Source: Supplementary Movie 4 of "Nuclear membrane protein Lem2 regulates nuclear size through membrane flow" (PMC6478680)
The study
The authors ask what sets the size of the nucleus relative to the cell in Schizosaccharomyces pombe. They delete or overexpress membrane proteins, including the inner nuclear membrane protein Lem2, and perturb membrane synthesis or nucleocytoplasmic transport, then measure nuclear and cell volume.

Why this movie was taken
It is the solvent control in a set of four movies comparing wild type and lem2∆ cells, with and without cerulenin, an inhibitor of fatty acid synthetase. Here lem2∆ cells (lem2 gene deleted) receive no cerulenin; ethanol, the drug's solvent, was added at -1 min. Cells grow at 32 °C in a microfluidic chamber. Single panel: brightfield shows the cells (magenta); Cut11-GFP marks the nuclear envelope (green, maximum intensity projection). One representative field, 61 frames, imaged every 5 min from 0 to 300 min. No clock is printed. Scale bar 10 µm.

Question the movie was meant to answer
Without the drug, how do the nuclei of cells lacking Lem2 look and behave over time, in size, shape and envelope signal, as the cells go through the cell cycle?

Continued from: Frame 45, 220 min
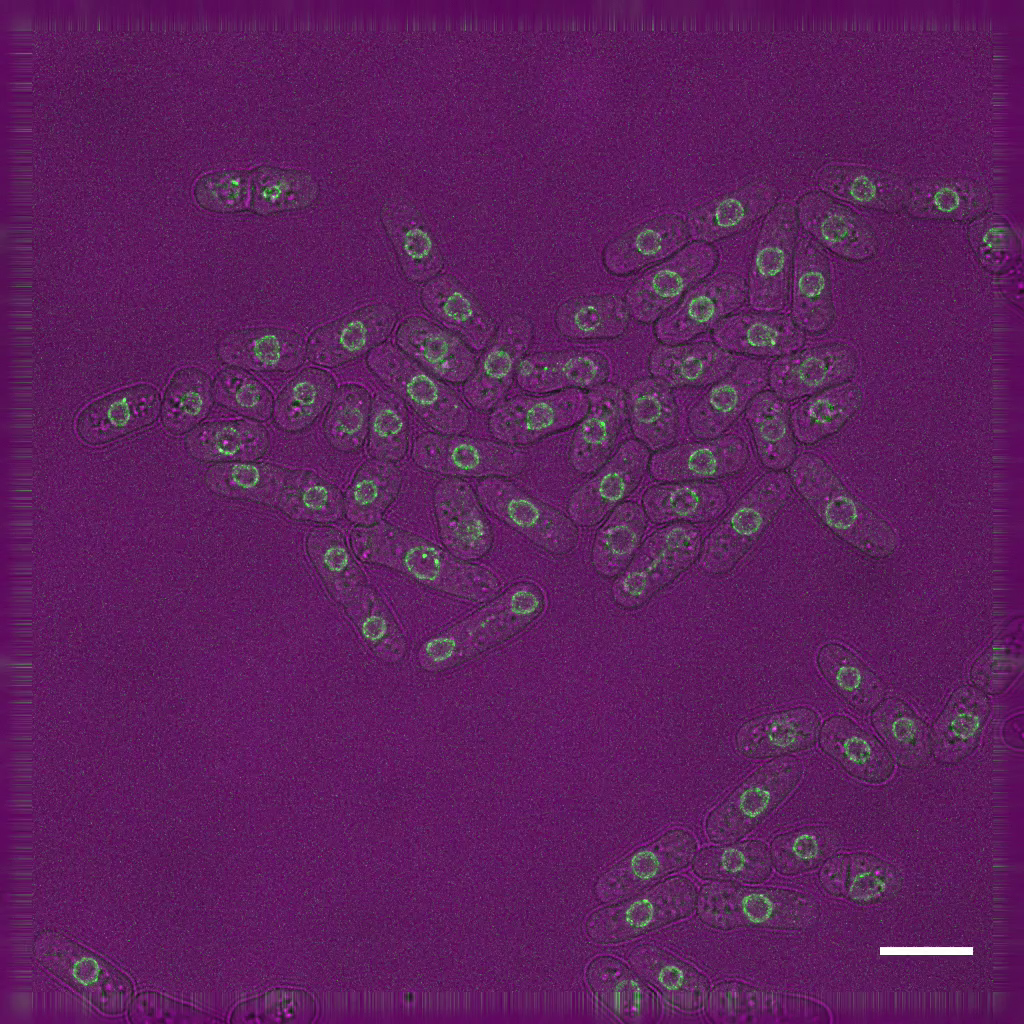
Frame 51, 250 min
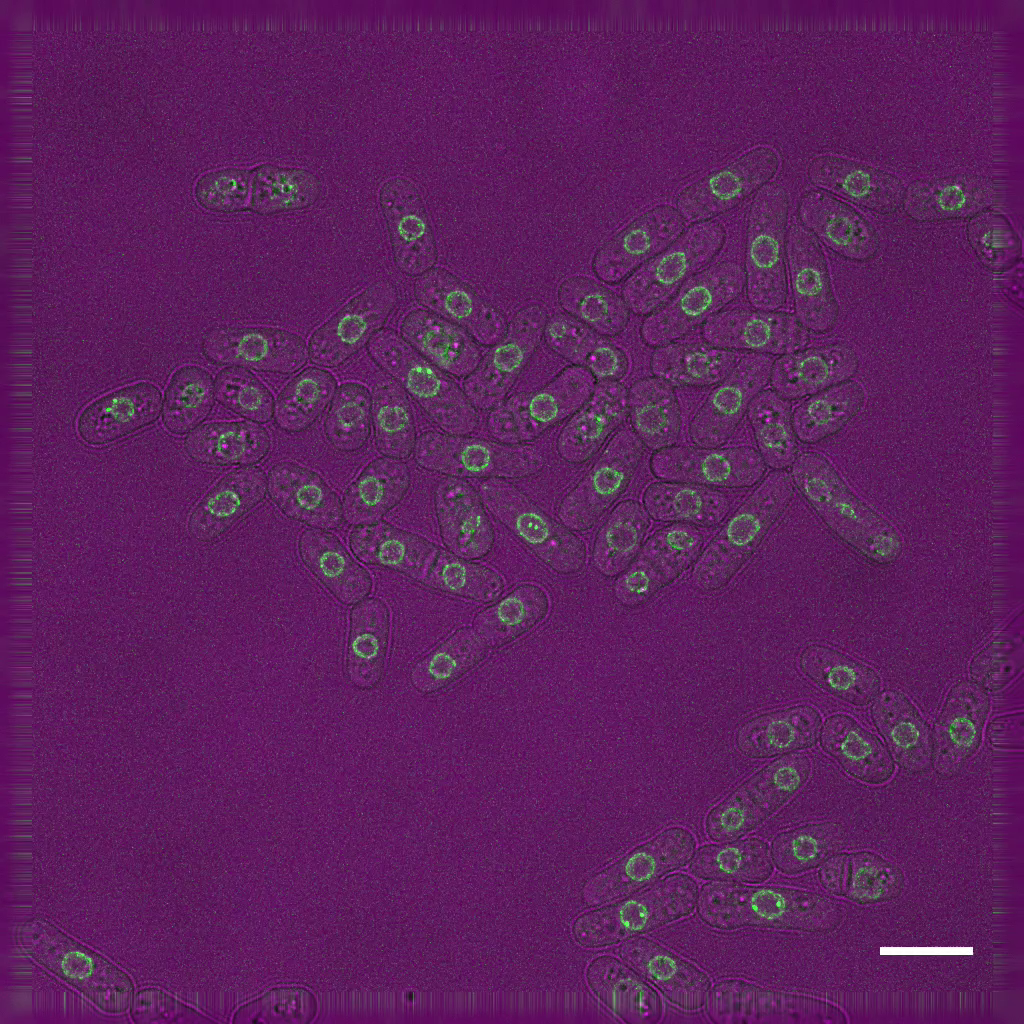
Even very uneven nuclear division is not always permanent without Lem2. The tiny Cut11 cluster left at 220 min loses its dotted bridge and opens into a ring about 2 µm across by 250 min, still smaller than its roughly 3 µm sister. It was therefore probably a small, collapsed nucleus rather than a mere envelope fragment, and it has partly re-expanded, perhaps by import and membrane supply.

The foci-bearing nucleus below the cluster did enter mitosis: it is a bar at 230 min and bridged daughters at 235 min. These drift from about 9 to 7 µm apart as the bridge disappears, a modest recoil that probably follows spindle disassembly. A lower-right cell and a long cell at the cluster's right edge also divide, the latter still showing a clumpy bridge. Four large nuclei now carry bright Cut11 foci, some close together and others on opposite sides, suggesting successive stages of pole separation.

The isolated pair, the unstable compact nucleus and the nucleus beside the off-centre septum remain disorganised.

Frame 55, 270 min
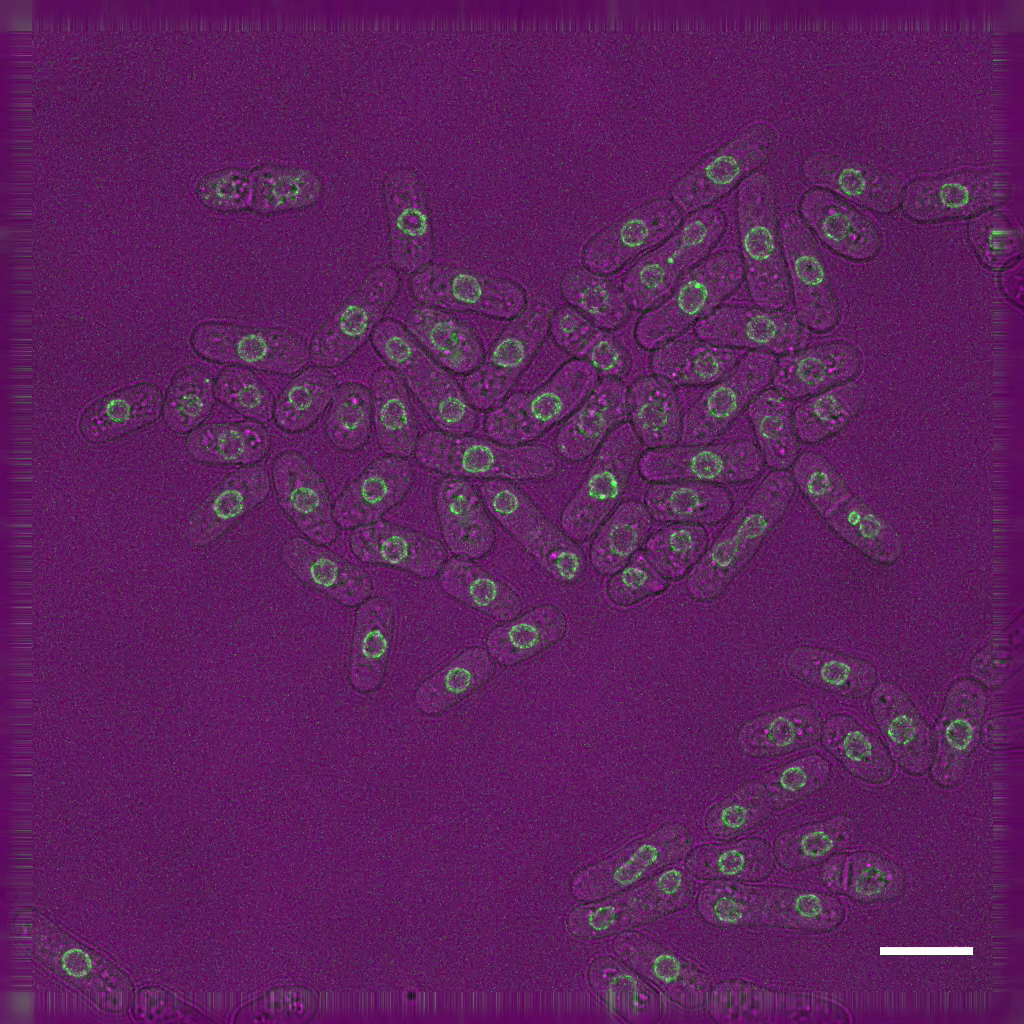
Mitosis without Lem2 still runs quickly and mostly evenly. All four nuclei carrying Cut11 foci at 250 min have divided, which supports reading those foci as spindle pole bodies. In the two central cells, a nucleus with foci at 255 min is a bar at 260 min and two bridged daughters at 265 min; by 270 min both bridges have gone. The envelope therefore changes shape within about 10 min. Three more nuclei follow: one upper daughter pair is still bridged, while another nucleus is a dumbbell and a third a bar.

The clumpy bridge at the cluster's right edge resolves differently. Its Cut11 gathers into a bright body beside one daughter, probably leftover envelope or a small nuclear fragment; Cut11 cannot show whether it contains DNA.

The unequal central sisters are now divided by a septum, and the smaller remains behind. The unstable compact nucleus forms another small, irregular ring, while the isolated pair and the nucleus beside the off-centre septum remain disorganised.

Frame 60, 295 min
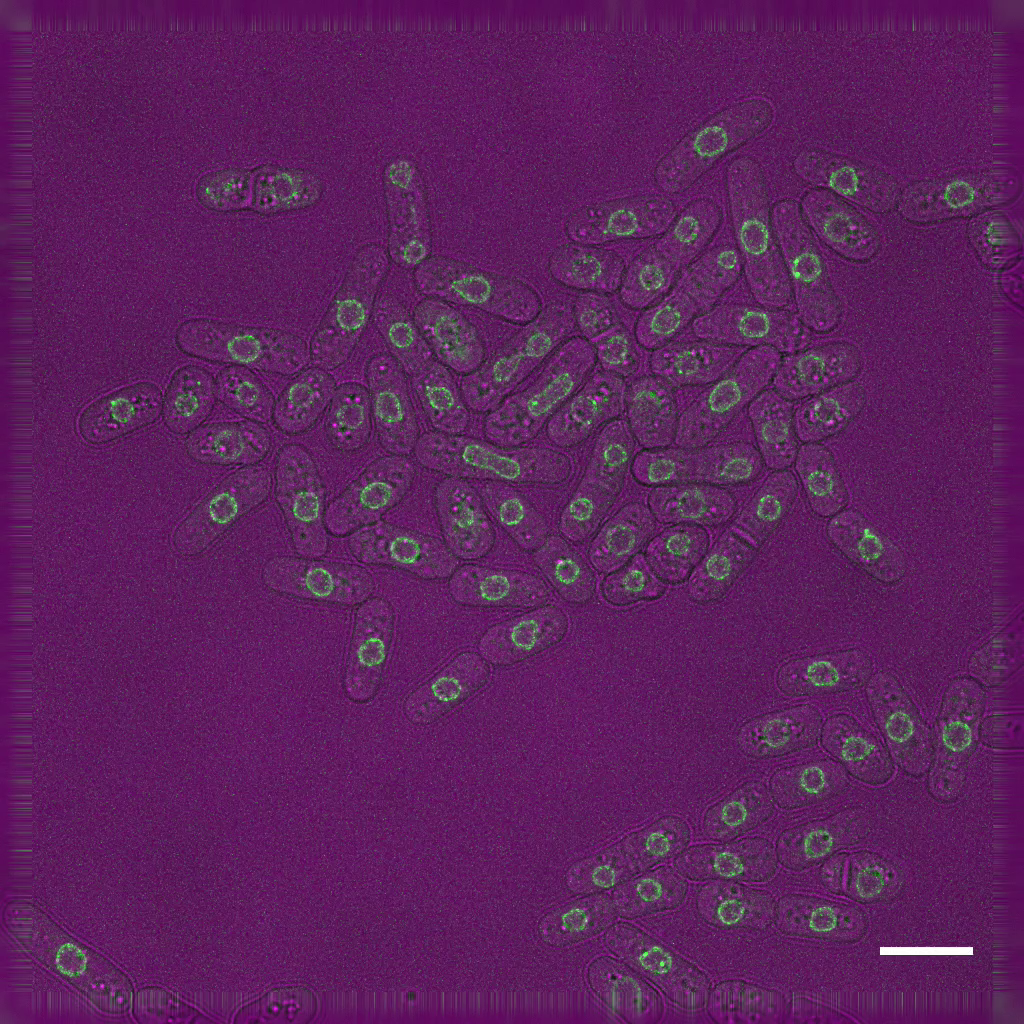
Cells without Lem2 keep entering mitosis, and most still split the envelope evenly. In two central cells, foci-bearing nuclei become bars and then bridged daughters within about 10 min, and a third group of neighbours shows foci by 285–290 min and bars or a dumbbell by 295 min. The upright cell at left goes from bar to daughters near opposite ends in 5 min. The former dumbbell at the cluster's lower right has a septum by about 290 min, again slower than nuclear division.

One upper cell divides unequally. Its nucleus becomes lobed at 280 min and pinches off a small body, which by 295 min is a ring about 2 µm across beside a sister of over 3 µm. The asymmetry is already present while a bridge joins them, again pointing to uneven partitioning in anaphase.

The bright Cut11 body beside a daughter at the right edge now caps its nucleus, so leftover envelope was probably reabsorbed or remains attached. The chronically disorganised nuclei show no clear recovery.

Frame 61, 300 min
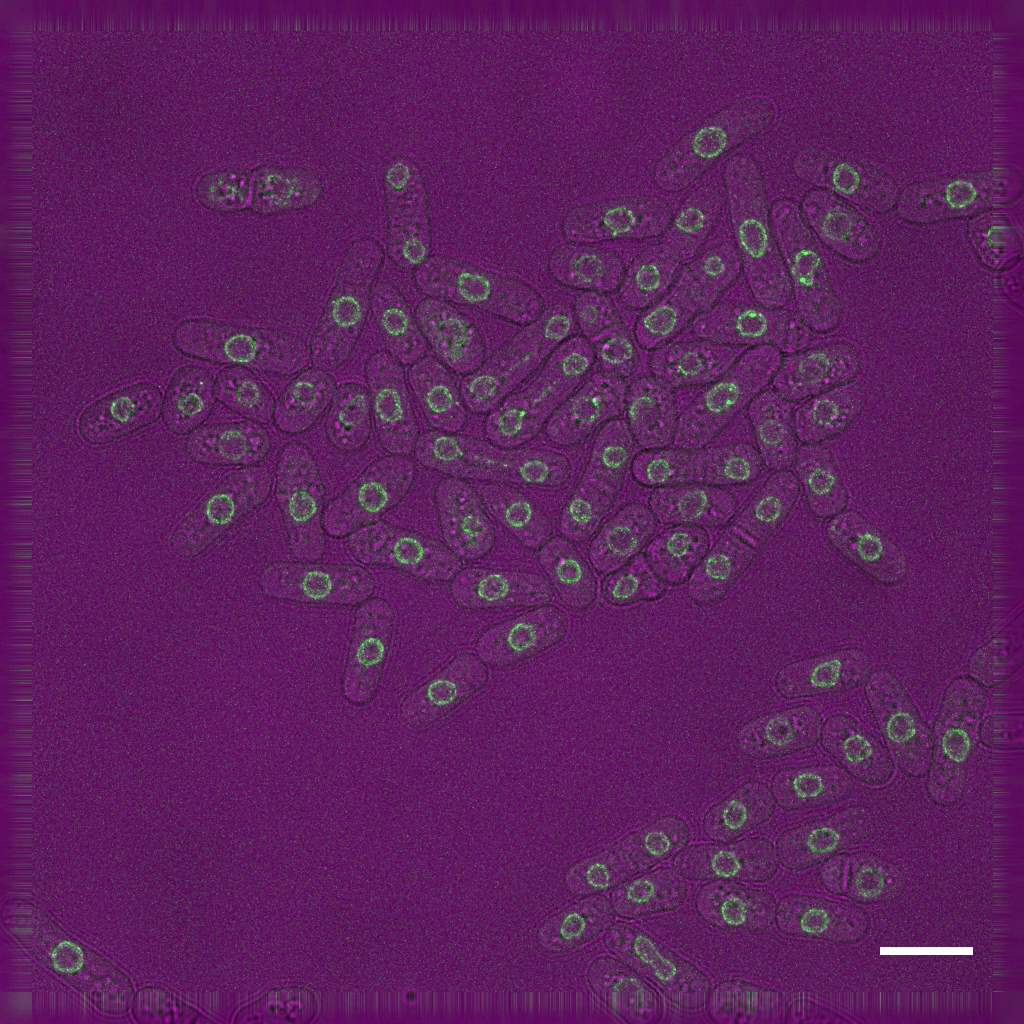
The spindles of the three neighbouring central cells complete anaphase elongation together. In five minutes a dumbbell and two bars about 5–6 µm long become paired daughter nuclei 9–10 µm apart, joined only by dotted Cut11 strands. Each pair is nearly equal, so without Lem2 the envelope can still supply enough membrane for this rapid shape change while lipid synthesis is intact. A lower-right nucleus is now a dumbbell, and a large nucleus at the cluster's right carries bright foci, probably preparing to follow.

Pointed extensions on two interphase nuclei round up, consistent with reversible envelope distortion. The unequal upper sisters remain unequal, and the isolated pair stays disorganised, its Cut11 now scattered dots.

Over five hours, the nuclei that entered mitosis mostly divided evenly, and their number rose about 2.2-fold. Other cells never took part: at least six nuclei present at 0 min have not divided by 300 min, and most of these now have a dim or patchy rim. In the wild-type solvent control, nuclei are the same width but have smoother, more uniform rims and increase about 3.5-fold. The irregular envelopes and slower multiplication therefore fit Lem2 loss better than an effect of ethanol alone, although each strain is represented by one field.

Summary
Fission yeast divides its nucleus inside an intact envelope: a spindle stretches it while lipid synthesis and the ER supply membrane. With synthesis uninhibited, most lem2∆ nuclei that entered mitosis completed it, and nuclei in the field rose from about 40 to nearly 90 in 300 min. Interphase nuclei were mostly round, about 2.5–3 µm across, and larger in long cells. Cut11 foci, probably spindle pole bodies, preceded a bar or dumbbell and then daughters joined by a dotted bridge, all within 10–15 min (25–40, 100–115, 255–270, 285–300 min). Septation and cell separation took tens of minutes.

A minority misbehaved. The isolated cell's large nucleus became three unequal bodies by 20 min and scattered dots by 75 min. One compact nucleus alternated between ring and clump from about 35 min. Unequal sisters arose at 80, 220 and 295 min. In one short cell, a septum line appeared beside both sister nuclei by about 170 min, and they seemingly rejoined by 190 min. Some cells never divided in 300 min.

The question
The movie answers it largely. It clearly shows that, without the drug, most lem2∆ nuclei stay roundish, enlarge as cells lengthen, carry a dotted Cut11 rim and divide nearly evenly (75, 190, 250 and 300 min). It also shows a minority with unequal, clumped or patchy envelopes (75 min: the isolated pair and the compact nucleus; 300 min: unequal upper sisters).

Beside the wild-type solvent control, nuclear width is the same (median Cut11 ring about 2.3 µm, measured along its rim, in both), but lem2∆ rims are less regular (median variation in radius about 11–14% against 7–8%). Nuclei increase about 2.2-fold here and 3.5-fold in wild type. Ethanol alone therefore does not explain the defects, although one field per strain leaves chance, light and local conditions open. The nuclear-to-cell volume ratio remains unmeasured, and Cut11 cannot show leakage or total membrane. In other work, lem2∆ cells with an import reporter kept it in the nucleus, and only about 1% leaked in mitosis (PMC7264229), so frequent leakage should not be assumed.

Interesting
1. Growth splits the population. At least six nuclei present at 0 min, at the left, centre and right of the cluster, never divide in 300 min, and most lose about half their Cut11 rim contrast, while neighbours divide and stay bright. This could mean arrest after envelope damage, or light or chamber stress. The difference is clear; its cause is uncertain. Track lineages in both strains with a nuclear import reporter and varied light dose.

2. Sister nuclei can apparently reunite. In the short cell they separate by only about 3.5 µm, touch at about 170 min as a septum line appears to one side of both, and give one larger nucleus by 190 min. A short spindle followed by crowding and fusion is plausible, with moderate confidence because projection can hide overlap. Image tubulin, histone and a nucleoplasmic marker in 3D.

3. Unequal nuclei do not share one fate. The tiny cluster at 220 min opens to about 2 µm by 250 min, whereas the compact nucleus never recovers. Import capacity, DNA content or envelope sealing may decide this; it is a guess. Measure import, DNA and volume in each sister.

